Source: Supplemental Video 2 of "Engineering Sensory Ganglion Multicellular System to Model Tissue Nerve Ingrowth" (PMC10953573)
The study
The authors break adult cow dorsal root ganglia (DRG) into micro-scale tissue units (neurons with attached satellite glial cells) and culture them in collagen gel, either left randomly positioned or assembled into dense rings by mild vibration-driven fluid forces, to model nerve ingrowth into intervertebral disc tissue.

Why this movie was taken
It is part of the functional comparison of the two culture layouts. From the text and the scattered units in the frames, this is most likely the random (non-assembled) culture, but the caption does not say so. Cells are loaded with the calcium dye Fluo-4, imaged by wide-field fluorescence at low magnification (5x). Colour gives calcium signal from low (dark blue/purple) to high (yellow/white), as on the printed bar. Single panel. No stimulus is mentioned for this recording; culture day is probably about 4 (not certain). Acquisition is stated as 30 Hz, but the movie's playback timing and scale bar length are not given; many frames are duplicates.

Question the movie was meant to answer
Does calcium in the tissue units change over time, and how do any changes in different units relate in time and space?

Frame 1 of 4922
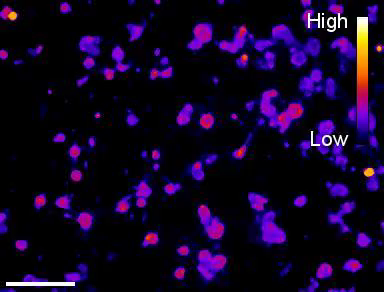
These are micro-scale pieces of adult cow dorsal root ganglion held in collagen: sensory neuron cell bodies with satellite glia still attached. In the intact ganglion, the glia wrap each soma and buffer potassium and transmitter around it. Neurons raise calcium mainly through voltage-gated channels when they fire, whereas glia raise it more slowly, through receptors and internal stores, and can pass it on by ATP release or gap junctions. Fluo-4 reports calcium in both cell types, so at this magnification each signal is a unit's combined readout. With no stimulus mentioned, the recording asks whether units change calcium spontaneously, and whether neighbours do so together.

At the start most units sit at low to moderate signal, as expected of cells near rest. They lie as single rounded bodies or small clumps separated by dark gel, fitting a random layout in which few units touch. A few small, compact bodies are much brighter; they could be active, calcium-overloaded and dying, or simply dye-rich, since Fluo-4 brightness also depends on loading, thickness and focus. One elongated unit tapers into a faint process pointing toward a nearby cluster, possibly a neurite, though a glial extension would look similar. A single frame gives baseline only, not activity.

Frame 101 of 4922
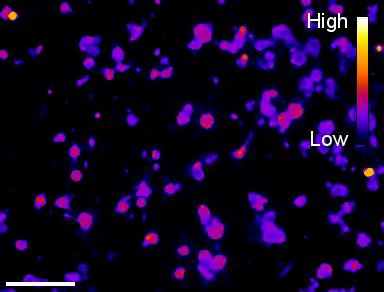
The tissue units hold their calcium steady over this interval: no unit rises or falls beyond frame-to-frame flicker, and no signal passes between neighbours. That fits resting sensory neurons, which in other preparations are mostly silent without a stimulus because their membrane potential sits well below firing threshold, while pumps and exchangers balance calcium leak.

The brightest compact bodies also stay bright without decaying. A single burst of firing should have begun to fade within seconds, so a sustained state is more likely if the interval lasts that long: calcium overload in damaged cells, or simply dense dye loading. The tapered unit and the cluster its process points toward are equally steady, so nothing yet shows that they communicate.

This quiet is weak evidence, because duplicated frames leave the real time covered uncertain, and at this magnification single action potentials or small glial signals could be missed.

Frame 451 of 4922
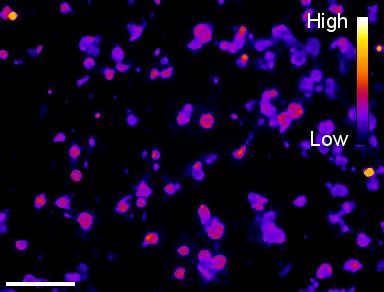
The tissue units stay at their resting calcium levels through this longer stretch. None shows a rise and decay beyond flicker, and no change spreads within a clump or between touching units. The ranking from dim to bright also holds, so the differences between units reflect stable properties, such as dye loading, thickness or resting calcium, rather than different moments in a firing cycle.

The brightest compact bodies still neither fade nor spread their signal to the dimmer cells beside them. This strengthens the case for a sustained state over a brief burst, but cannot separate damaged cells from dye-rich ones. The tapered unit and the nearby cluster stay steady too, so the process still shows no sign of carrying a signal.

With no general dimming, bleaching or dye leakage is not obvious here, giving a usable baseline for judging any later transient.

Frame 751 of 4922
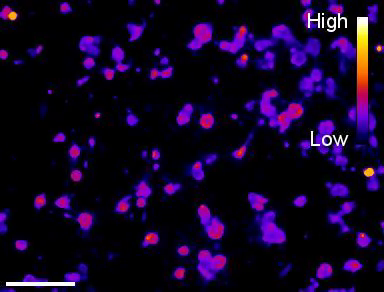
Two tissue units raise calcium in this interval, the first clear activity of the recording. In a pair of joined units near the lower middle of the field, a small patch at the outer margin of the larger body begins to climb soon after the interval starts, peaks about 4 seconds later if playback is near the acquisition rate, and has lost most of that rise by the end. The change is modest, but it stays above flicker for about 10 seconds. The rest of that body barely follows, and its joined partner stays flat.

While that patch is recovering, a single unit far away, close to the edge of the imaged field, starts a stronger rise. A compact spot at one margin of its body leaves its flat baseline about two seconds before the interval ends and is still climbing. I will call it the edge unit.

In both units calcium is probably rising in one cell or part of one: a small neuron that is firing, a satellite glial cell releasing stored calcium, or a region of a larger soma. The two episodes overlap in time, but units near each stay at baseline, as do the tapered unit and its neighbouring cluster, so nothing visible travels between them. Chance overlap is the simpler reading.

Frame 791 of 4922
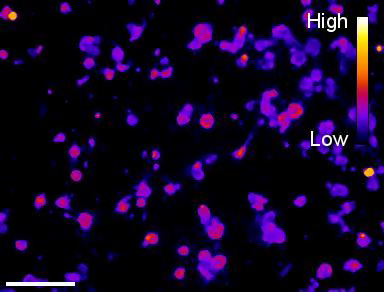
The cell at the margin of the edge unit is still loading with calcium. Over this short interval its spot grows brighter and slightly broader, and its elevation above rest increases by about a third. Entry or store release must therefore still be outpacing the pumps and exchangers that clear calcium.

If playback is near the acquisition rate, the climb has now lasted more than three seconds. That is slow for one action potential, and fits repeated firing, glial store release or early overload in an injured cell. In large sensory neurons driven for half a second, genetically encoded indicator signals took about 1.2 seconds to rise, and part of that was the indicator itself [PMC6709205].

The signal stays confined: the rest of the unit and its neighbours remain at baseline, giving no evidence so far of gap-junction or ATP-mediated spread. The patch in the paired unit loses a little more of its small remaining elevation. The tapered unit and the cluster near its process are unchanged.

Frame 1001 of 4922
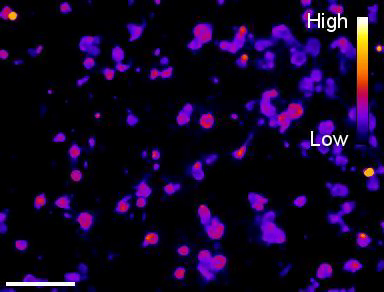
The cell at the margin of the edge unit reaches its calcium maximum and begins to turn down. Its spot keeps brightening and broadening through roughly the first quarter of this interval, holds near its highest level around the middle, and has lost about a seventh of its elevation by the end. If playback is near the acquisition rate, calcium took about five seconds to approach its maximum and stayed close to it for nearly five more before clearance gained the upper hand.

A single brief burst of firing would probably have produced a faster rise and an earlier fall, so prolonged firing, a slow glial store-release response backed by calcium entry, or a temporary failure of calcium control now look more likely. The start of recovery already counts against a cell simply filling with calcium.

The signal remains confined to that spot. The rest of the unit and its neighbours do not follow, so high calcium in one cell is not visibly recruiting others. In the paired unit, the earlier patch returns to rest early in the interval. The tapered unit and the cluster near its process vary only within flicker, and the brightest compact bodies remain steady.

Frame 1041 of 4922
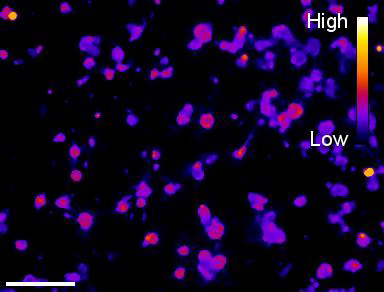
The cell at the margin of the edge unit keeps its calcium high but continues the slow decline that has just begun. The spot loses only a few percent of its elevation in this short interval, perhaps little more than a second, and shows no second rise. Clearance is therefore slightly ahead of entry or store release, rather than in a fixed balance with it.

Slow clearance from a high level could mean that some calcium is still entering or being released, or that the pumps face a large load. In sensory neurons, pumps of the endoplasmic reticulum and plasma membrane do most of the clearing, with mitochondria and sodium-calcium exchange contributing for large loads [PMC6709205].

The rest of its unit and the nearest neighbours remain at baseline, so the raised cell still shows no sign of recruiting others. The tapered unit, its faint process and the cluster it points toward change only within flicker, with no front of calcium moving along the process.

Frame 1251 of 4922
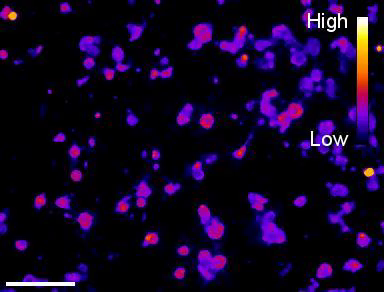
The cell at the margin of the edge unit goes on clearing its calcium. Its spot dims and shrinks steadily through this interval, but about three fifths of its peak elevation remains at the end, so recovery is only partial. Pumps and exchangers are probably outpacing a waning calcium entry or store release.

This weakens the injury reading, because a cell in calcium overload would be expected to stay high or climb, although slow dye leakage from a damaged cell could also dim it. A rise over several seconds and a much slower decline fit a glial store-release response or prolonged neuronal firing better than one brief burst.

The event is fading without having recruited its unit or neighbours. The tapered unit, the cluster near its process and the brightest compact bodies change only within flicker, so no coordinated signalling has appeared.

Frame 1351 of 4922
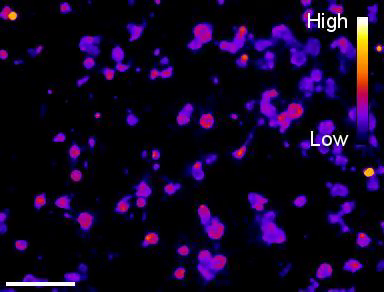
The cell at the margin of the edge unit is still well above rest and clears only a little more calcium in this interval. More than half of its peak elevation remains, so this is the middle of a long decline, not a return to baseline. No new rise begins in any other unit.

In other work, mitochondria contribute to recovery from large calcium loads in sensory neurons, alongside the store and membrane pumps [PMC6709205]; slow release from them could prolong the decline. A weak continuing entry or store release, in neuron or glia, would look the same. If playback is near the acquisition rate, this covers only about three seconds, too short to tell a slow tail from a lasting new level, so incomplete recovery from injury remains possible.

The tapered unit, its process and the cluster beyond it stay steady, so the fading event has triggered no visible delayed response in them.

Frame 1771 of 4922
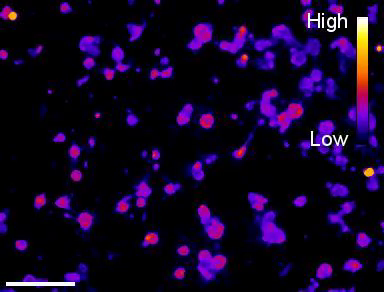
The cell at the margin of the edge unit clears much of its remaining calcium. Its spot, still distinct when this interval began, loses more than half of the elevation it had left, and about a quarter of the peak elevation remains at the end. The slow recovery was therefore not a lasting new level. Pumps and exchangers are probably finishing the job as mitochondrial release, or a weak residual entry or store release, runs down.

Recovery this far makes irreversible calcium overload less likely, though dye leaking from a damaged cell could still mimic it. If playback is near the acquisition rate, the spot stayed above half of its peak elevation for about 25 seconds. In awake mice, spontaneous calcium transients in dorsal root ganglion neurons averaged about 6 seconds [PMC6625980]. This event would thus be long for ordinary firing, which tilts toward glial store release or unusually prolonged firing without proving either; the preparation, species and indicator all differ.

No second rise follows, and neighbouring units, the tapered unit and the cluster beyond its process stay steady.

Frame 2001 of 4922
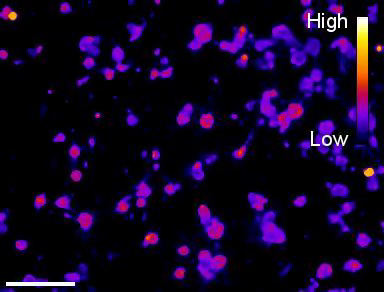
The cell at the margin of the edge unit continues its slow return to rest, going from about a quarter to about a tenth of its peak elevation. Clearance is still slightly ahead of any leak or release, and the cell does not fire or release again. From first rise to this point the episode has lasted about 44 seconds, if playback is near the acquisition rate.

Every other unit I can follow holds its calcium within flicker. Neighbouring units show no delayed response, which makes recruitment by slowly diffusing ATP less likely, at least at a size this magnification can detect. The tapered unit and the cluster beyond its process also hold steady; the process wavers in faintness at times, but no calcium front travels along it. The brightest compact bodies remain bright, still consistent with either dense dye loading or lasting calcium overload.

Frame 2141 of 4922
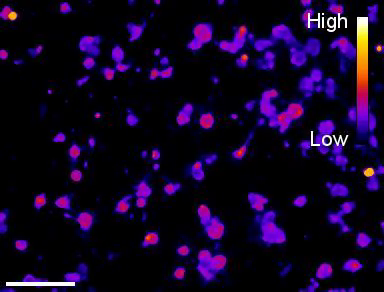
The cell at the margin of the edge unit clears most of the little calcium it still held, and only about a twentieth of its peak elevation remains. Its rise still looks like a single episode, but the quiet that would test for a slow rhythm is only beginning. All other units remain at rest, with no calcium rise, decay or spread beyond flicker.

The tapered unit keeps its signal concentrated in the body, with a faint process pointing toward the neighbouring cluster that stays about equally visible throughout. The brighter lobe of the cluster flickers slightly at its rim, but not in a sustained way or in step with the tapered unit. Proximity alone is therefore not producing visible co-activity here, though single action potentials or weak glial signals could pass undetected.

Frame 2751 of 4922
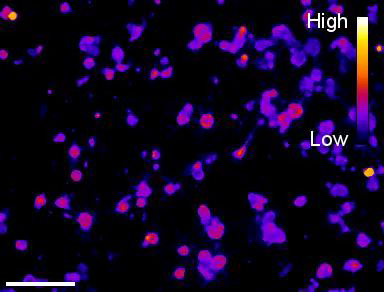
The tissue units are now all at rest. The cell at the margin of the edge unit loses its last trace of raised calcium early in this interval and then stays flat. If playback is near the acquisition rate, the interval lasts about 20 seconds, less than half the length of that cell's own episode, so a slow rhythm is not excluded.

The tapered unit keeps its calcium signal in the body, and its faint process remains visible without a moving calcium front. Both lobes of the cluster it points toward vary only slightly and return, so there is still no sign of signalling between them. The brightest compact bodies neither fade nor brighten, again pointing to a stable condition rather than firing.

Most neurons are probably held below firing threshold. In other work only about 3% of dorsal root ganglion neurons fire spontaneously in vitro [PMC6625980], so silence in most units is expected without a stimulus, though single spikes could still be missed.

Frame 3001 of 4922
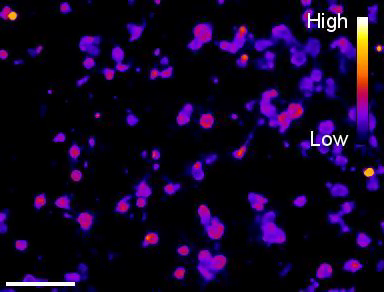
The tissue units stay at rest, with no calcium rise, decay or spread beyond flicker. If playback is near the acquisition rate, this adds about eight seconds of quiet. Neither the edge unit nor the paired unit rises again, so the episode in each remains single.

The tapered unit keeps its signal in the body, and its process and both lobes of the neighbouring cluster only waver slightly and return, with no ordered sequence from one to the other. The brightest compact bodies also hold their level.

Spontaneous activity therefore looks sparse here. Most neurons are probably well below firing threshold, and their glia are not releasing enough stored calcium to register. The stable signal also shows that dye loss remains too slow to hide a large transient, though not necessarily single spikes.

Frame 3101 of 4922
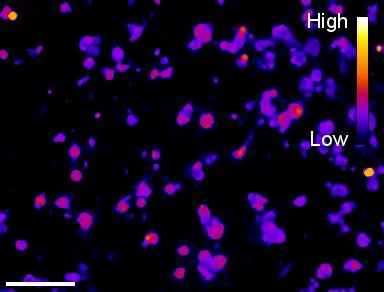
Another local calcium rise, the third of the recording, builds in the brighter lobe of the cluster beyond the tapered unit. A small patch at the lobe's outer margin, on the side away from the tapered unit, leaves its baseline soon after the interval begins, climbs to its highest level and ends brighter and broader. This patch was already somewhat brighter than the rest of its lobe, but the new change is sustained and far exceeds the earlier rim flicker. If playback is near the acquisition rate, most of the climb takes about two seconds. That is slow for one action potential, and fits a satellite glial cell releasing stored calcium, or repeated firing in a neuron, with calcium entering faster than it is cleared.

The rest of the lobe and the adjoining lobe barely change. The tapered unit and its process stay steady, so nothing suggests that they triggered the rise. The edge unit and the paired unit, far across the gel, also stay quiet. The events look independent, each confined to part of a unit, and this one comes long after the others ended.

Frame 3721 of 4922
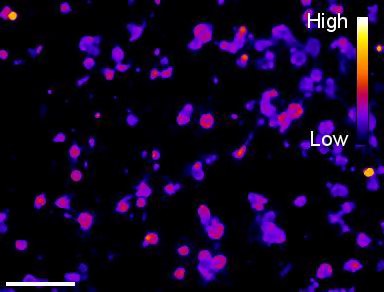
The cell at the outer margin of the cluster's brighter lobe has cleared its calcium. The raised patch persists for the first seconds, falls to half about a third of the way through and returns to its own level from before the event well before the interval ends. Pumps and exchangers have therefore probably overtaken a waning calcium entry or store release. If playback is near the acquisition rate, the whole episode lasts about 18 seconds, and the full recovery argues against irreversible overload.

Like the earlier events, this one fades without visibly recruiting the rest of its own unit, even though the bodies there touch. The tapered unit and its process hold steady within flicker, so they show no delayed response. The paired unit is quiet, and the spot in the edge unit drifts up only by about a twentieth of its first rise, too little to call a repeat.

The fast climb and slower fall fit glial store release or a bout of neuronal firing. In mice, calcium signals in satellite glia mostly arise at arbitrary intervals not linked to neuronal firing [PMC11024818], so an isolated glial event would not be surprising. Three reversible, local episodes now fit sparse, independent spontaneous activity.

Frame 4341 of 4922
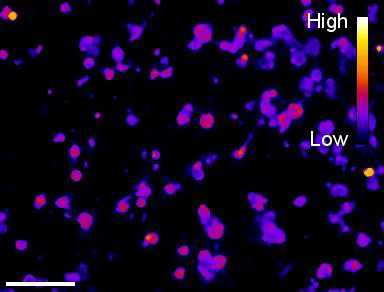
The tissue units are back at rest, and all three cells that had shown calcium episodes stay quiet. If playback is near the acquisition rate, this adds about 20 seconds without a clear new rise, decay or spread; the slight upward drift in the edge unit's spot settles back to baseline. At the outer margin of the cluster's brighter lobe, the patch remains a little brighter than the cells beside it. It was equally bright before its episode, so this is its stable state, through dye content, thickness or resting calcium, and not load left over from the event.

No episode has been followed by a clear repeat, so rare, isolated events still fit better than a fast rhythm. Bodies touching the recovered patch show no delayed rise, which weakens the case for slow recruitment by released ATP or through gap junctions, although small signals could be missed. The tapered unit keeps its signal in the body, with no calcium front along its process. The brightest compact bodies remain steady, so their state is still either dense loading or lasting overload.

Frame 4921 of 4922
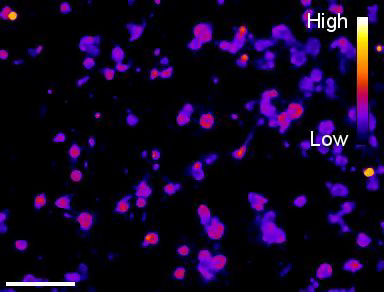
The tissue units end the recording at rest, with no calcium rise, decay or spread beyond flicker. If playback is near the acquisition rate, this adds about 19 seconds of quiet. The patch at the outer margin of the cluster's brighter lobe keeps the level it had before its episode, and the cells in the edge unit and the paired unit stay at baseline, so no episode clearly repeats.

Across the movie, then, calcium does change spontaneously, but I could follow only three clear, reversible episodes among dozens of units. They lay far apart; the first two overlapped briefly in time, and the third came more than a minute later. None recruited touching bodies. The tapered unit stayed steady throughout, despite its process pointing toward the cluster. This fits cells acting independently, probably because most neurons sit below threshold and separated units have few working contacts. It does not show that contacts are absent, since single spikes could be missed, and whether the sources were neurons or glia remains unresolved.

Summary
Each tissue unit combines sensory neurons with attached satellite glia, and Fluo-4 reports their pooled calcium. Neurons raise calcium mainly by firing; glia raise it more slowly, largely from internal stores. Times below assume playback near 30 frames per second, which duplicated frames leave uncertain.

Most units held steady calcium throughout (frames 1–4921, about 164 s), so entry and clearance stayed balanced; the field's mean signal changed by less than 2%. Three cells departed from this. In a pair of joined units near the lower middle of the field, a marginal patch rose weakly from about frame 460 (15 s), peaked near 590 (20 s) and was back by about 820 (27 s). In a unit near the edge of the field, a marginal spot rose strongly from about frame 685 (23 s), was near its maximum at 850–990 (28–33 s), fell to half by about 1480 (49 s), to a tenth by about 2000 (67 s) and to baseline by about 2300 (77 s). A third, weaker rise built at the outer margin of the cluster's brighter lobe from about frame 3016 to 3106 (101–104 s), fell to half by about 3310 (110 s) and regained its earlier level between 3550 and 3720 (118–124 s). None spread visibly or clearly repeated. Recovery argues against irreversible overload, but glial store release and prolonged neuronal firing remain possible. A few compact bodies stayed bright throughout, through dense dye loading or lasting overload.

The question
The movie answers partly. Calcium does change in this culture, but rarely: three clear, local episodes among dozens of units. Frames 451–751 show the first, 751–2141 the second, and 3001–3721 the third. The first was half recovered when the second was starting, but the two lay far apart with steady units near each, so chance overlap is the simpler reading. The third began about 78 s after the second. This indicates sparse, apparently independent activity rather than synchrony or a travelling wave. Three events cannot establish a statistical relationship, and single spikes or weak glial signals could be missed.

The paper's Supplemental Video 1 gives a useful contrast. There, cells packed in a dense curved band, apparently the assembled ring, show a calcium rise that starts in a few cells at the inner margin near frame 1100 and passes along the band in both directions until about frame 2250, with cells typically staying above half-maximum for about 1150 frames. Calcium can therefore spread between cells of this kind when they are densely packed. With one recording of each layout, no stated stimulus for this one and different overall brightness, the pair suggests but does not prove that assembly causes the coordination.

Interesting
1. All three rises stayed at unit margins and fell more slowly than they rose. The strongest stayed above half its peak for about 25 s, against about 6 s for spontaneous transients of sensory neurons in awake mice [PMC6625980]. This could mean that satellite glia, which surround neurons, were the source (low to moderate confidence; small neurons or part of a soma could look similar). In mice, glial calcium signals mostly arise unlinked to neuronal firing [PMC11024818]. Test with cell-specific calcium indicators at higher magnification, adding tetrodotoxin or depleting stores with thapsigargin.

2. The strongest rise here was about as slow as the rises within the wave of Video 1, yet it did not spread. Scattered units may generate the same kind of cell response but lack enough touching, coupled partners to pass it on (low to moderate confidence). Touching bodies also failed to follow, so gap-junction or ATP coupling may be weak here (low confidence in the cause). Test by stimulating one cell in each layout, with and without gap-junction or P2-receptor blockers, and by dye transfer.

3. The tapered unit's process stayed visible without a moving calcium front. It may be a neurite without a working contact, a silent neurite or a glial extension (low confidence on identity). Test by staining for beta-III tubulin and glial markers after imaging, then stimulating the unit electrically while recording from the cluster.

